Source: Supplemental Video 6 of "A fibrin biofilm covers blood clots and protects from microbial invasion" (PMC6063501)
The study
The authors study what happens to fibrinogen and fibrin where a clotting liquid meets air, using human blood, plasma and purified proteins, and mouse skin wounds.

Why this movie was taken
It belongs to a time-course set comparing fibrinogen alone, fibrin monomers and polymerizing fibrin. This one is the fibrinogen condition: purified human fibrinogen (1 mg/ml) in a drop in a slide well, not converted to fibrin. There are no cells. Green is Alexa Fluor 488-labelled fibrinogen (25 µg/ml) added as a tracer, so brightness reports how much fibrinogen is present. Single panel: a 3D rendering of confocal z-stacks at the drop's air-liquid interface (40x oil objective; 29 slices 0.7 µm apart, a stack every 60 s according to the methods). Printed axes: X and Y 0-210 µm, Z 0-20 µm. The printed clock runs from 1 to 3,600 s; the 363 movie frames outnumber the stacks expected at that interval, and the reason is not stated.

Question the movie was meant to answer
Does the amount or distribution of fibrinogen at the air-liquid interface change over an hour without conversion to fibrin, and if so, where and how fast?

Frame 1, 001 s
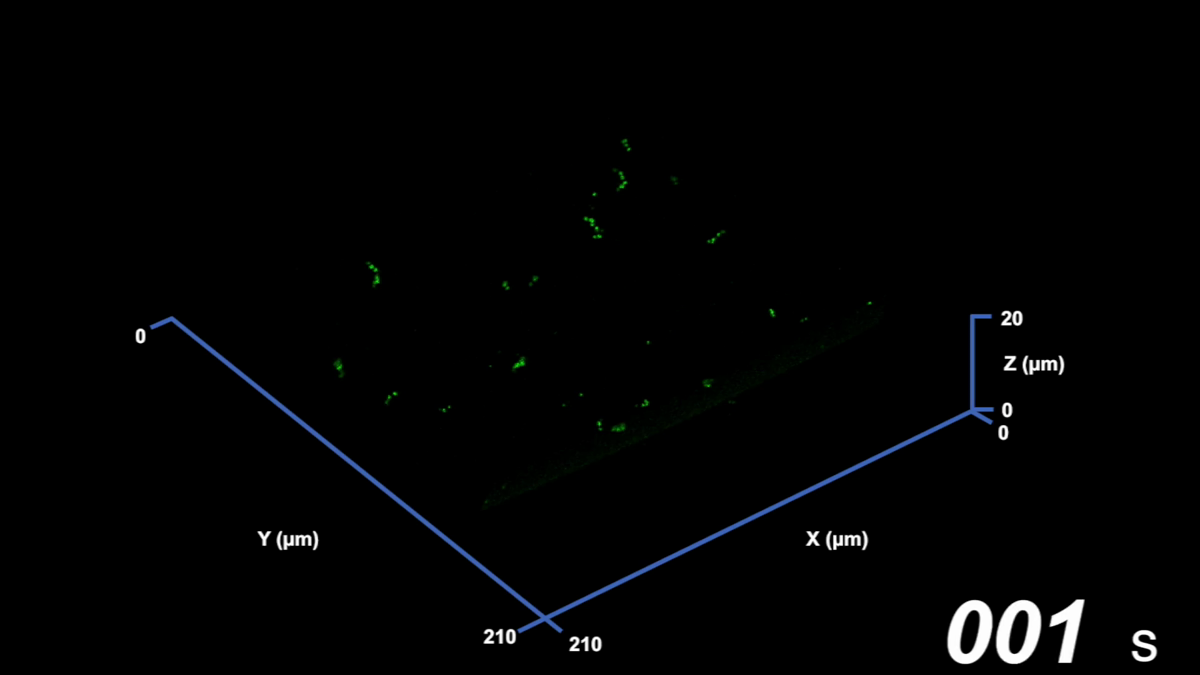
Fibrinogen is the soluble precursor of the clot's scaffold: a rod-like plasma protein about 45 nm long, built from paired Aα, Bβ and γ chains. Normally thrombin clips off its fibrinopeptides, exposing binding knobs that let the resulting fibrin monomers assemble into fibres. Here that step is withheld, and with no cells present the drop tests what fibrinogen does on its own where liquid meets air. In other work, fibrinogen is surface-active: it diffuses to such boundaries, adsorbs and can partly unfold. The question is whether this builds up a detectable layer within an hour, and whether that differs from the behaviour of fibrin.

At 1 s, no continuous fibrinogen sheet or fibre network is visible. Labelled fibrinogen appears as scattered, micrometre-scale specks and short beaded groups, plus a very faint band along one side of the volume, possibly dilute protein near the curved drop surface. Single molecules are far too small to resolve, so the specks are probably aggregates of fibrinogen or tracer; beading could also come from a particle drifting between slices. The dark space need not be protein-free, since dissolved fibrinogen, with tracer at only about 2.5% of the unlabelled concentration, may fall below the display threshold. This is the baseline for judging any accumulation.

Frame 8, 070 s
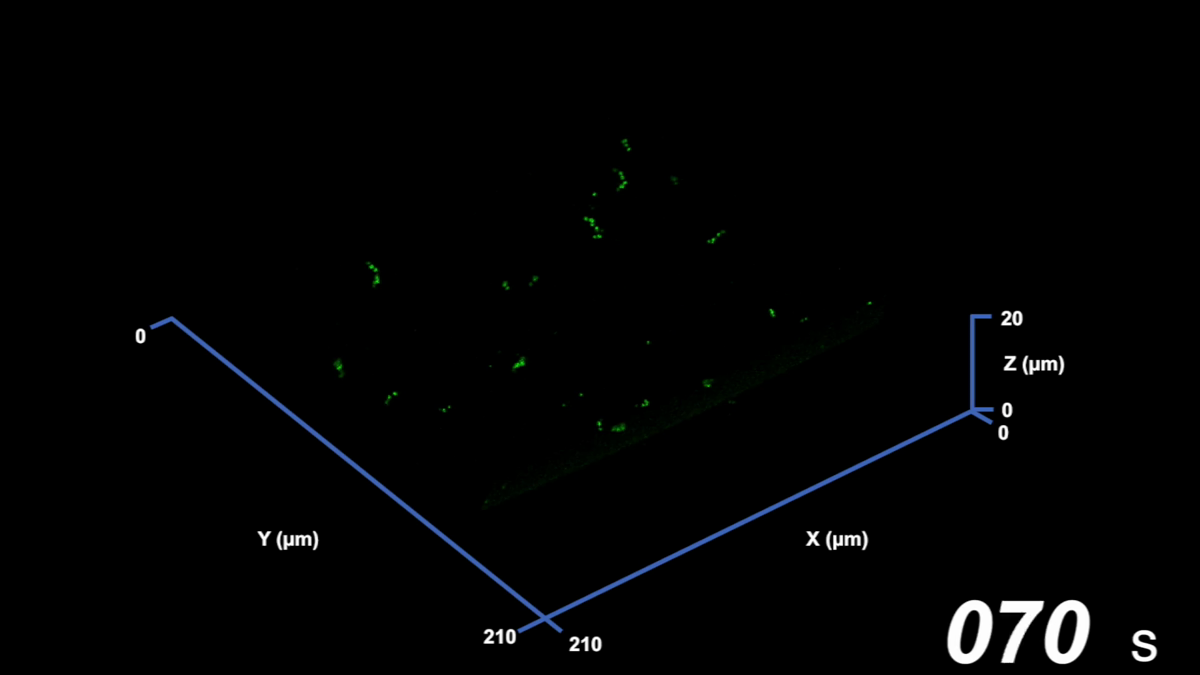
Fibrinogen shows no visible redistribution over this first 70 s: the specks keep the same positions, shapes and brightness, the faint band is no stronger, and no sheet or fibres appear.

That stillness is weak evidence of stability. Micrometre-sized aggregates free in watery liquid should wander several micrometres in a minute, so either they are held, for instance at the surface, or, more likely given the unchanged fine detail and the 60 s stack interval, one stack is being shown repeatedly. Beading from drift during a scan therefore remains possible.

Supply is unlikely to limit adsorption. From fibrinogen's known diffusion, a 1 mg/ml solution could deliver a monolayer's worth of protein to the surface within about a second. A sparsely labelled film a few nanometres thick could thus already exist below the display threshold. What can be excluded so far is only a rapid, visible build-up; later stacks must test for slower accumulation.

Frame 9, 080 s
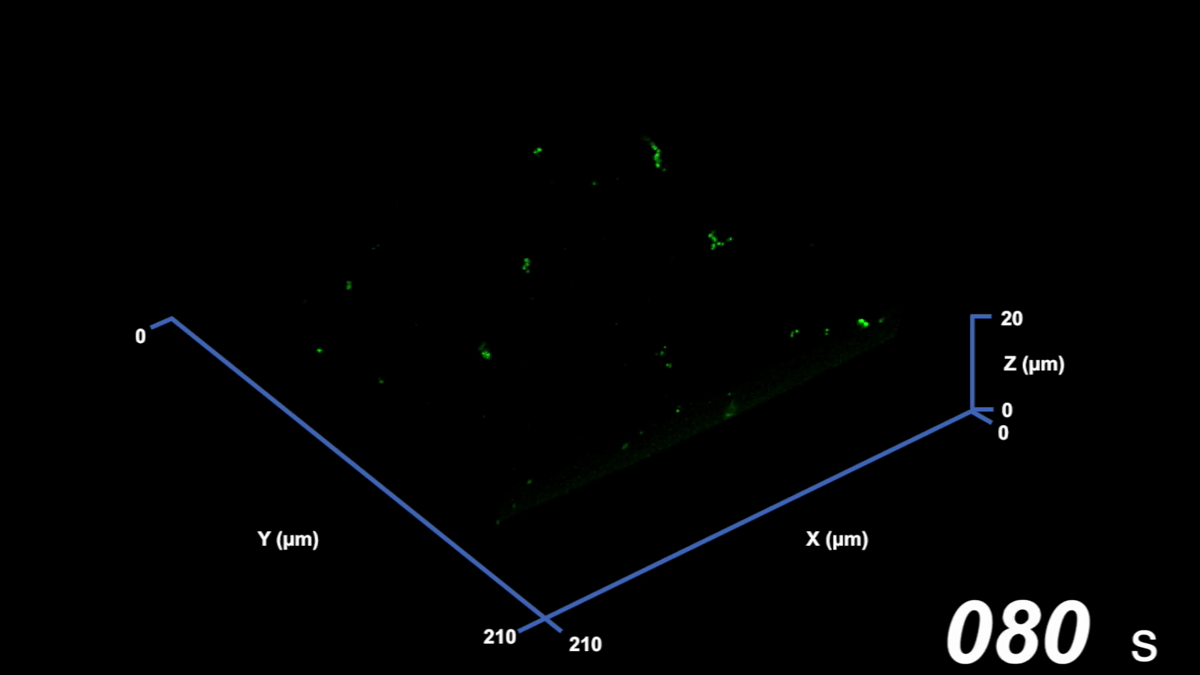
Fibrinogen is still behaving as a fluid suspension, not a film: its aggregates have exchanged positions wholesale within one 10 s clock step, after 70 s of exact stillness. Nearly none of the bright specks can be matched to an earlier one, and their overall number is similar or slightly lower. This supports the reading that a single stack was being repeated and a new one now appears, so the earlier alternative that the aggregates are held in place looks wrong.

Over about a minute, Brownian motion could carry a micrometre-sized particle roughly 10 µm, and evaporation-driven flow could add to that. A stiff skin would have kept any trapped aggregates in a fixed pattern, but these may lie in the liquid below, so a thin adsorbed layer remains possible.

The faint band is marginally clearer and displaced by several micrometres, perhaps because the drop surface or focus shifted. One step this small does not establish accumulation, and no sheet or fibres have formed.

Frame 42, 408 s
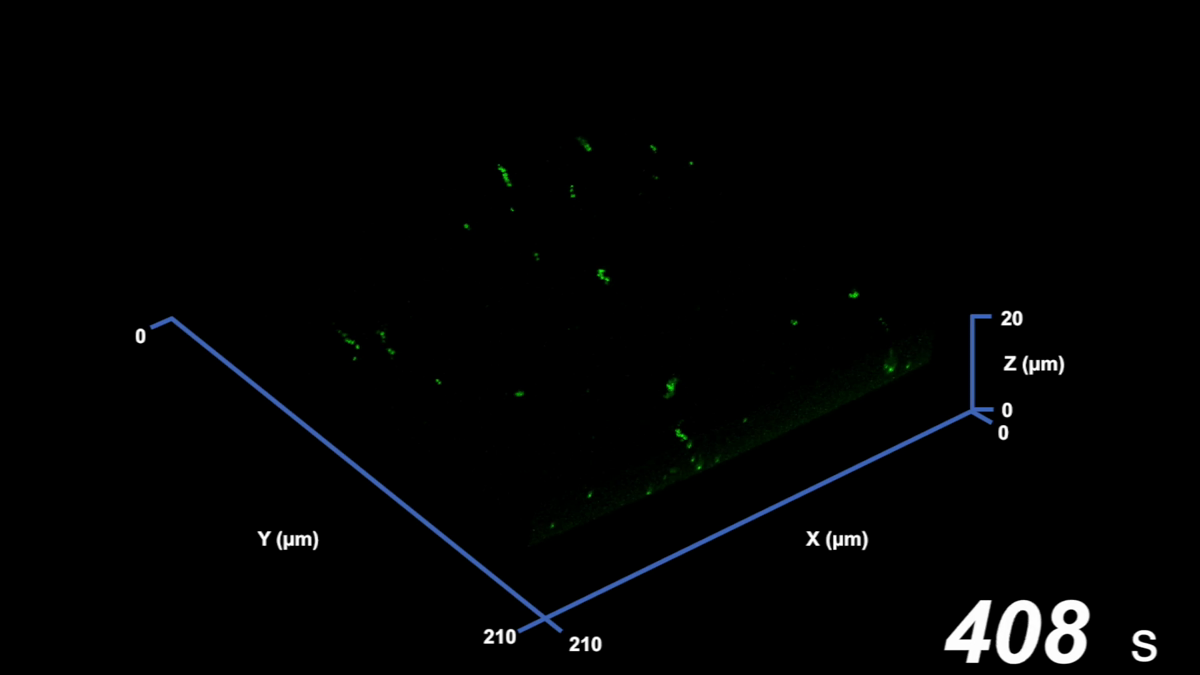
Fibrinogen aggregates now appear to be of two kinds. Most are still mobile: those away from the faint band take new positions with each new stack, as expected in liquid. A few along the band persist, including a bright pair near one end. They keep nearly the same spacing from 80 s to 408 s and travel with the band by about 20 µm, outward toward the edge of the imaged volume. The previous note was therefore too sweeping in rejecting held aggregates.

These retained aggregates are probably caught on a boundary, either the sloping drop surface or the wall of the well. An adsorbed fibrinogen film could hold them, but so could adhesion or capillarity. The shared movement slows from about 0.08 to 0.04 µm/s, as a drop surface or focus settling after the drop was placed would, so evaporation at a constant rate explains it less well. It does not look like fibrinogen spreading.

The band is broader and roughly twice as bright along its lower edge as at the start, but with the boundary still moving, its tilt or position could contribute, so accumulation remains unproven. After almost seven minutes, no continuous sheet or fibres are visible.

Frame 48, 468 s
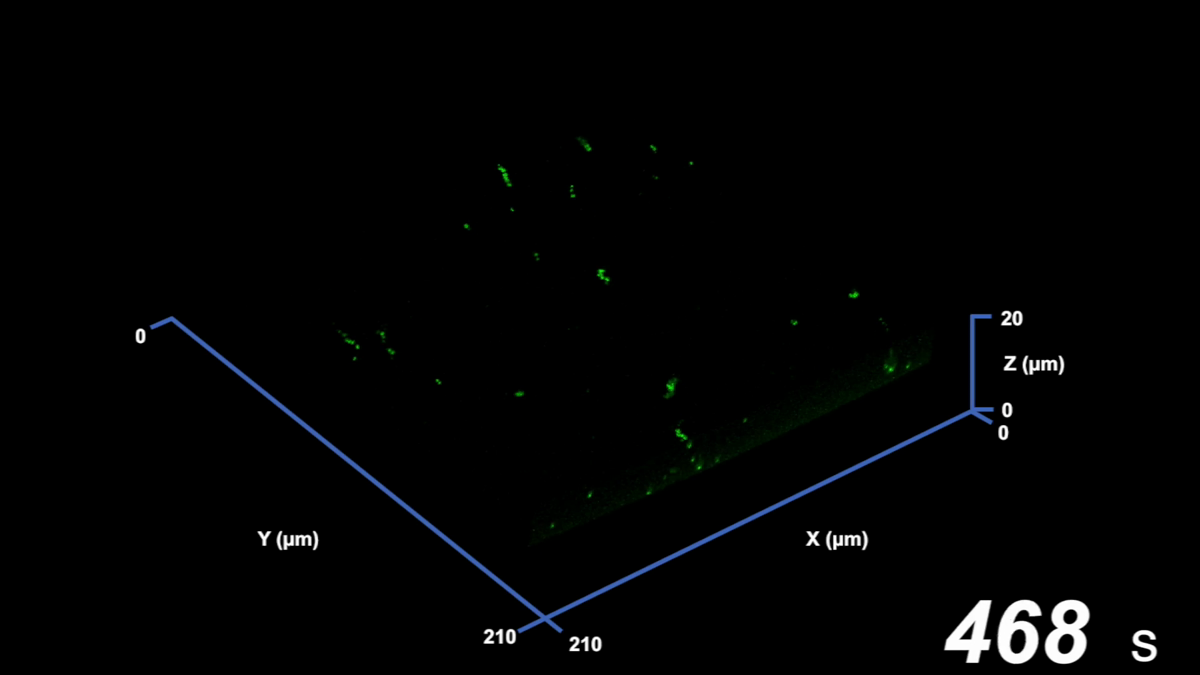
Fibrinogen shows no visible change from 408 to 468 s: the faint band keeps its extent and brightness, and no sheet or fibres appear. This minute probably adds no new measurement. Even the aggregates away from the band, which took new positions between earlier stacks, keep exactly the same places and shapes, as do the faintest specks. Sudden gelling or a stiffening surface film could immobilise particles, but would be unlikely to preserve every fine detail, and fibrinogen without thrombin is not expected to gel. A single stack held on display explains it better.

The fibrinogen in the drop was therefore probably still diffusing and exchanging with the surface, unseen. The interval should not be counted as evidence that its distribution is stable, nor that the aggregates along the band are more firmly held. The next new stack must show whether the band keeps shifting or gains signal.

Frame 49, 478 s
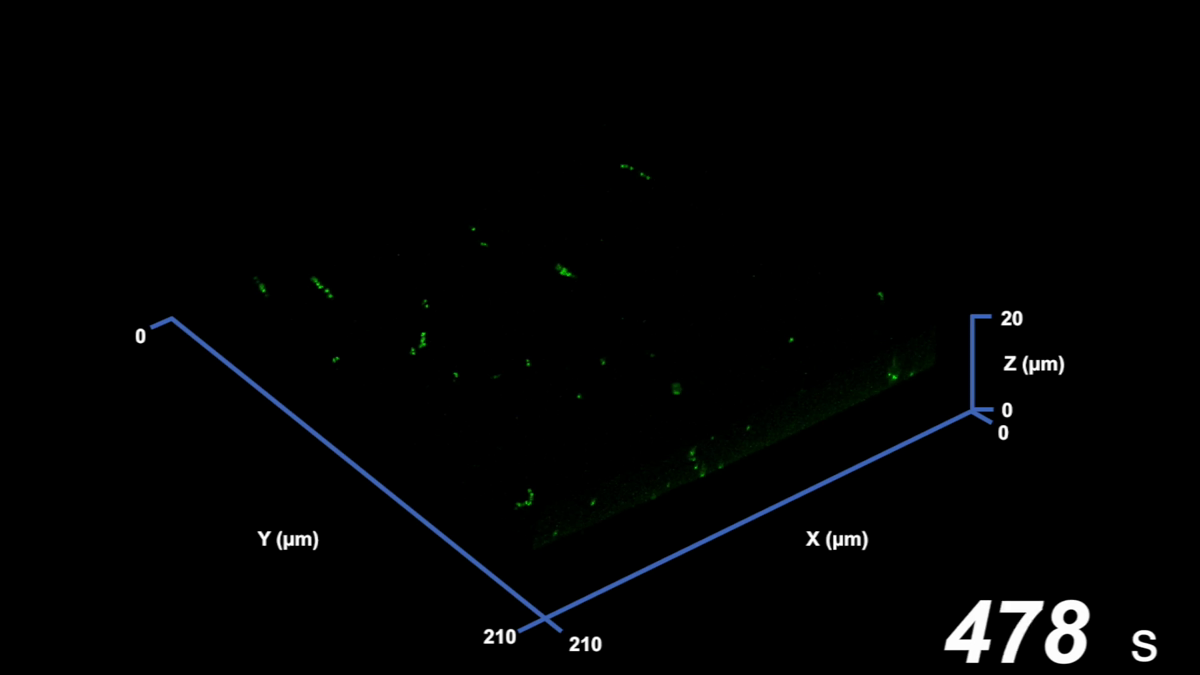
Fibrinogen in the body of the drop is still a freely moving suspension, which supports reading the preceding stillness as one stack held on display. With the new stack, the aggregates away from the band have rescattered so completely that almost none can be matched.

Along the band, by contrast, about nine aggregates, including the bright pair, keep their spacing and shift with the band by roughly two to four micrometres. Retention is thus more widespread than the "few" I described at 408 s. A common shift with no rearrangement fits attachment to a boundary that is moving, through settling, slow evaporation or focus drift, but does not show whether an adsorbed fibrinogen film does the holding.

Most retained aggregates look compact, while many mobile ones appear as beaded trails, so beading probably reflects movement between slices rather than fibre assembly. The band is not clearly brighter at this step, and no sheet or fibres appear: its rise since the start coincides with the boundary's movement, so after eight minutes net accumulation remains undemonstrated.

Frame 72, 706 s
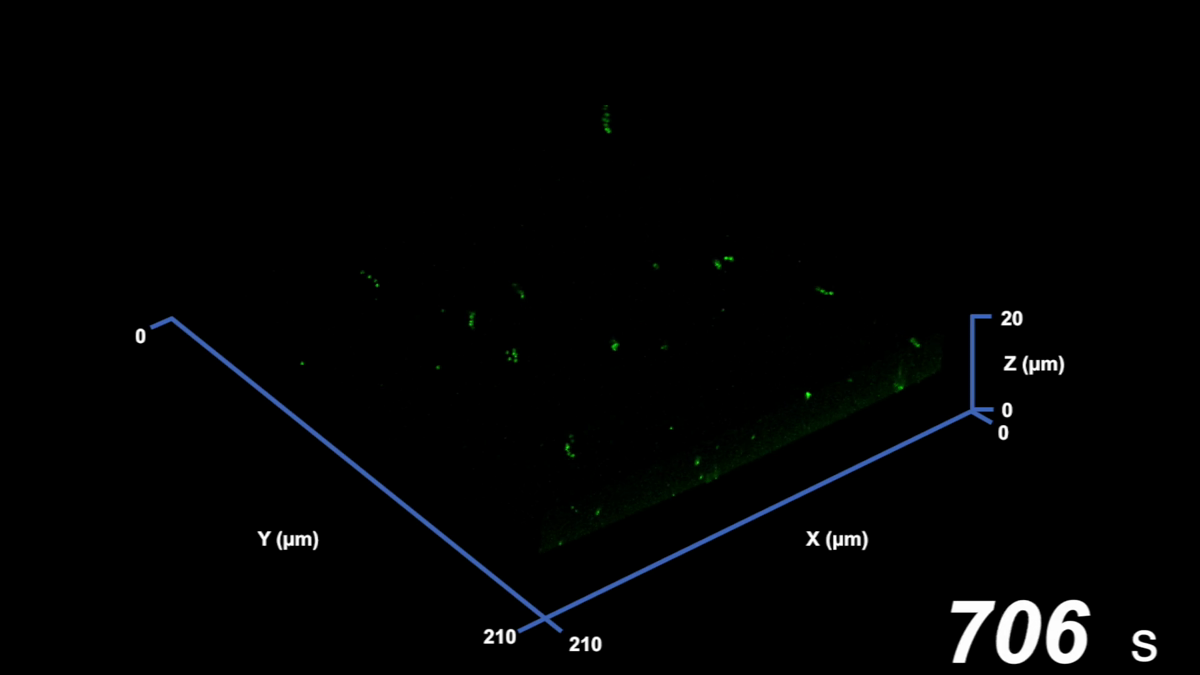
Fibrinogen aggregates may be arriving at the boundary one at a time, while those in the body of the drop stay free. The interval holds two new stacks, and at each one the mobile aggregates rescatter. One bright aggregate beside the band, absent from that spot at 478 s, is in place by 557 s. It remains there in the next stack, having shifted only slightly with the band, so it was probably captured after diffusion or flow brought it there. With only two stacks, chance or a different aggregate in nearly the same place cannot be excluded.

The older retained aggregates largely keep their spacing while they and the band move together by roughly 4-5 µm, in small steps, as a slowly moving boundary or focus would produce. The bright pair dims, perhaps through partial release, bleaching or reorientation, so retention need not mean growth. Individual captures would not make a molecular film: the band is not clearly brighter, and after nearly 12 minutes no continuous sheet or fibres are visible.

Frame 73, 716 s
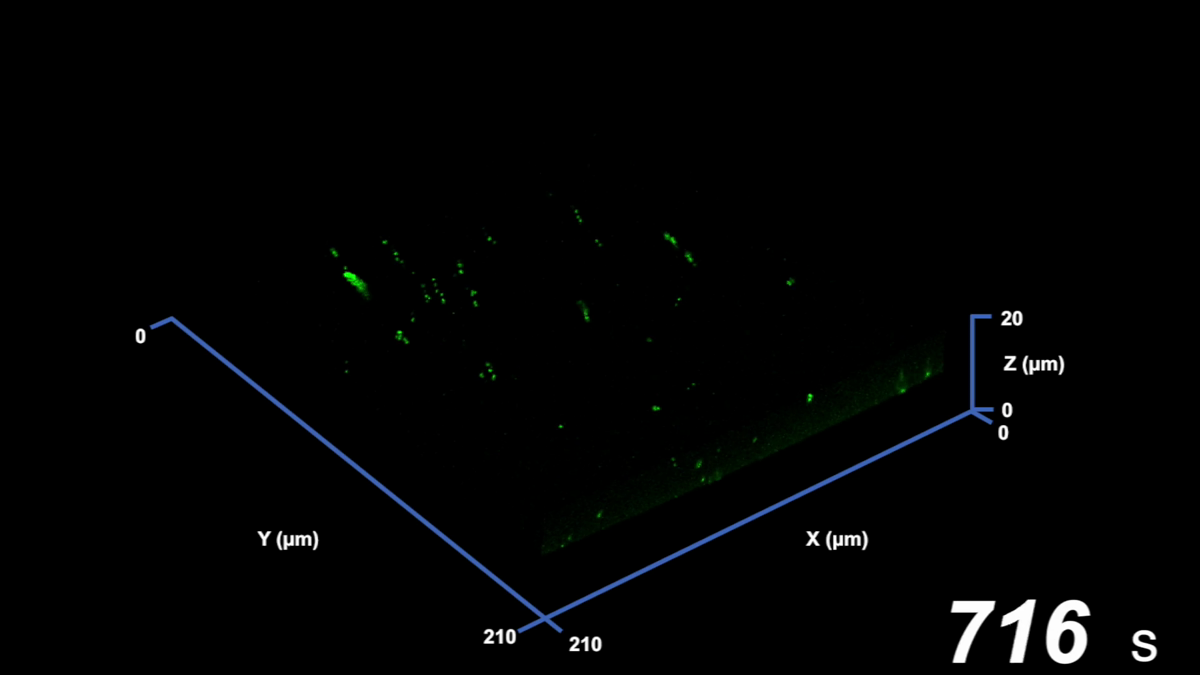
Fibrinogen aggregates in the body of the drop remain mobile, while those at the boundary stay put. A new stack rescatters the mobile ones, and the aggregate I suggested had been captured beside the band holds its place for a third stack, shifting with the band by under about 1 µm. Chance is now a weaker explanation, and capture a stronger one.

A second arrival is possible: a compact aggregate now sits on the band's lower edge near one end, beside an older retained one. A short aggregate lay several micrometres away at 706 s and is gone, but they cannot be shown to be the same. The next stack must test whether this one stays.

Many mobile trails now tilt the same way, hinting at a shared current, perhaps evaporation-driven, as well as diffusion. The largest, brightest aggregate so far probably drifted into view; one stack cannot show growth. The band is not clearly brighter, and no sheet or fibres have formed.

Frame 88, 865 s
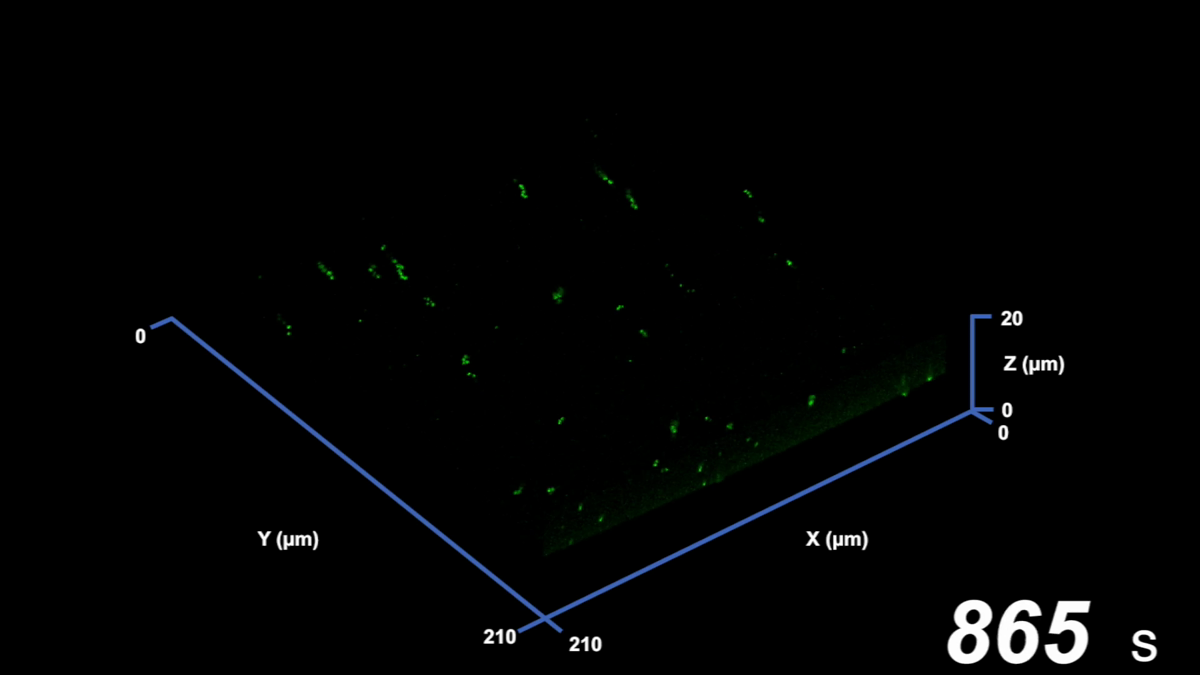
Fibrinogen aggregates are still being held at the boundary while those in the body of the drop move freely. Only one new stack appears, by 796 s, and the mobile aggregates rescatter again. The suspected capture beside the band is there for a fourth stack, and the possible second arrival near the band's end also stays beside its older neighbour. All shift with the band by about 1 µm, so lasting attachment is now likely for both.

The large bright aggregate is gone, supporting drift through the volume rather than growth. Many trails again tilt alike, roughly across the band, so a steady current looks more plausible. If it runs toward the boundary, as evaporation at a drop's edge can cause, it could deliver aggregates there. More lie near the band now, but one stack could be chance, and the trails do not reveal direction.

The band is at most marginally clearer, within what its shift might produce. After 14 minutes, no sheet or fibres are visible.

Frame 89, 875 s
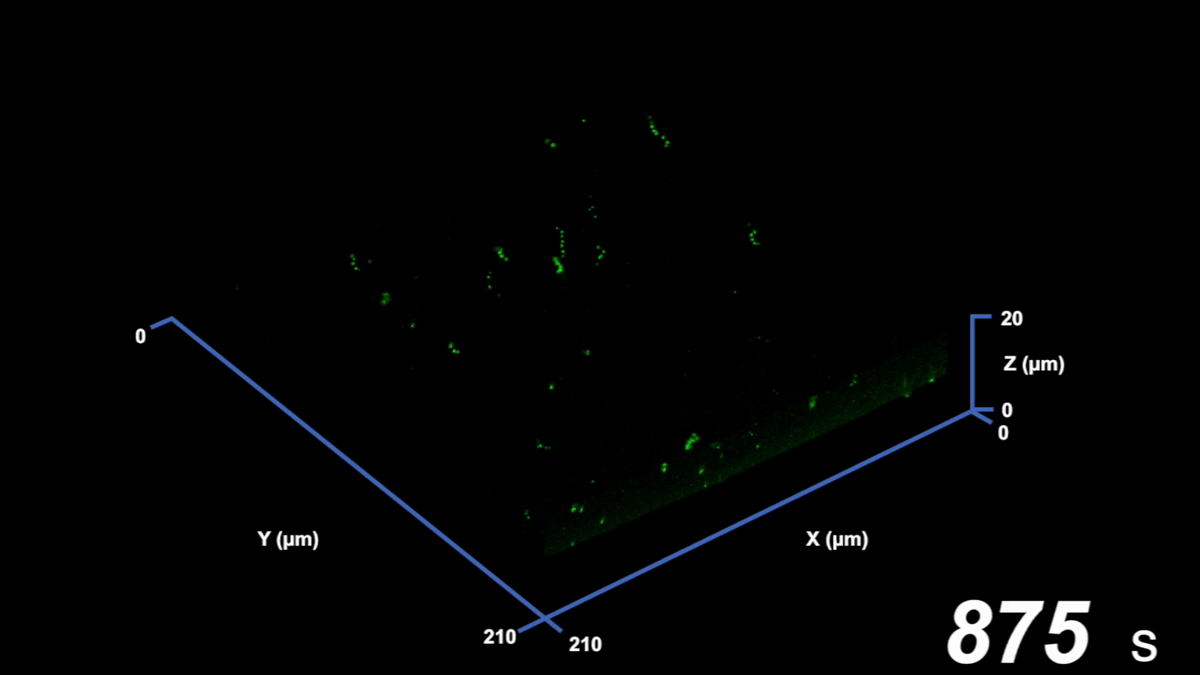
Fibrinogen remains split between a mobile suspension and a small retained population. A new stack has appeared: the aggregates in the body of the drop rescatter again, while those along the band keep their spacing and shift with it by about 1 µm. The first suspected capture is in place for a fifth stack, though dimmer, and the possible second arrival also stays, so attachment rather than chance remains the better explanation.

The current I favoured at 865 s now looks less certain: mobile trails point in several directions, as diffusion or a variable flow would produce. A bright cluster now lies near the band, but one stack cannot separate capture or clumping from passage.

The band is slightly clearer and more finely speckled. This may be early fibrinogen enrichment at the boundary, but more of the tilted boundary or the liquid beneath it entering the volume would look the same. No continuous sheet or fibres are visible.

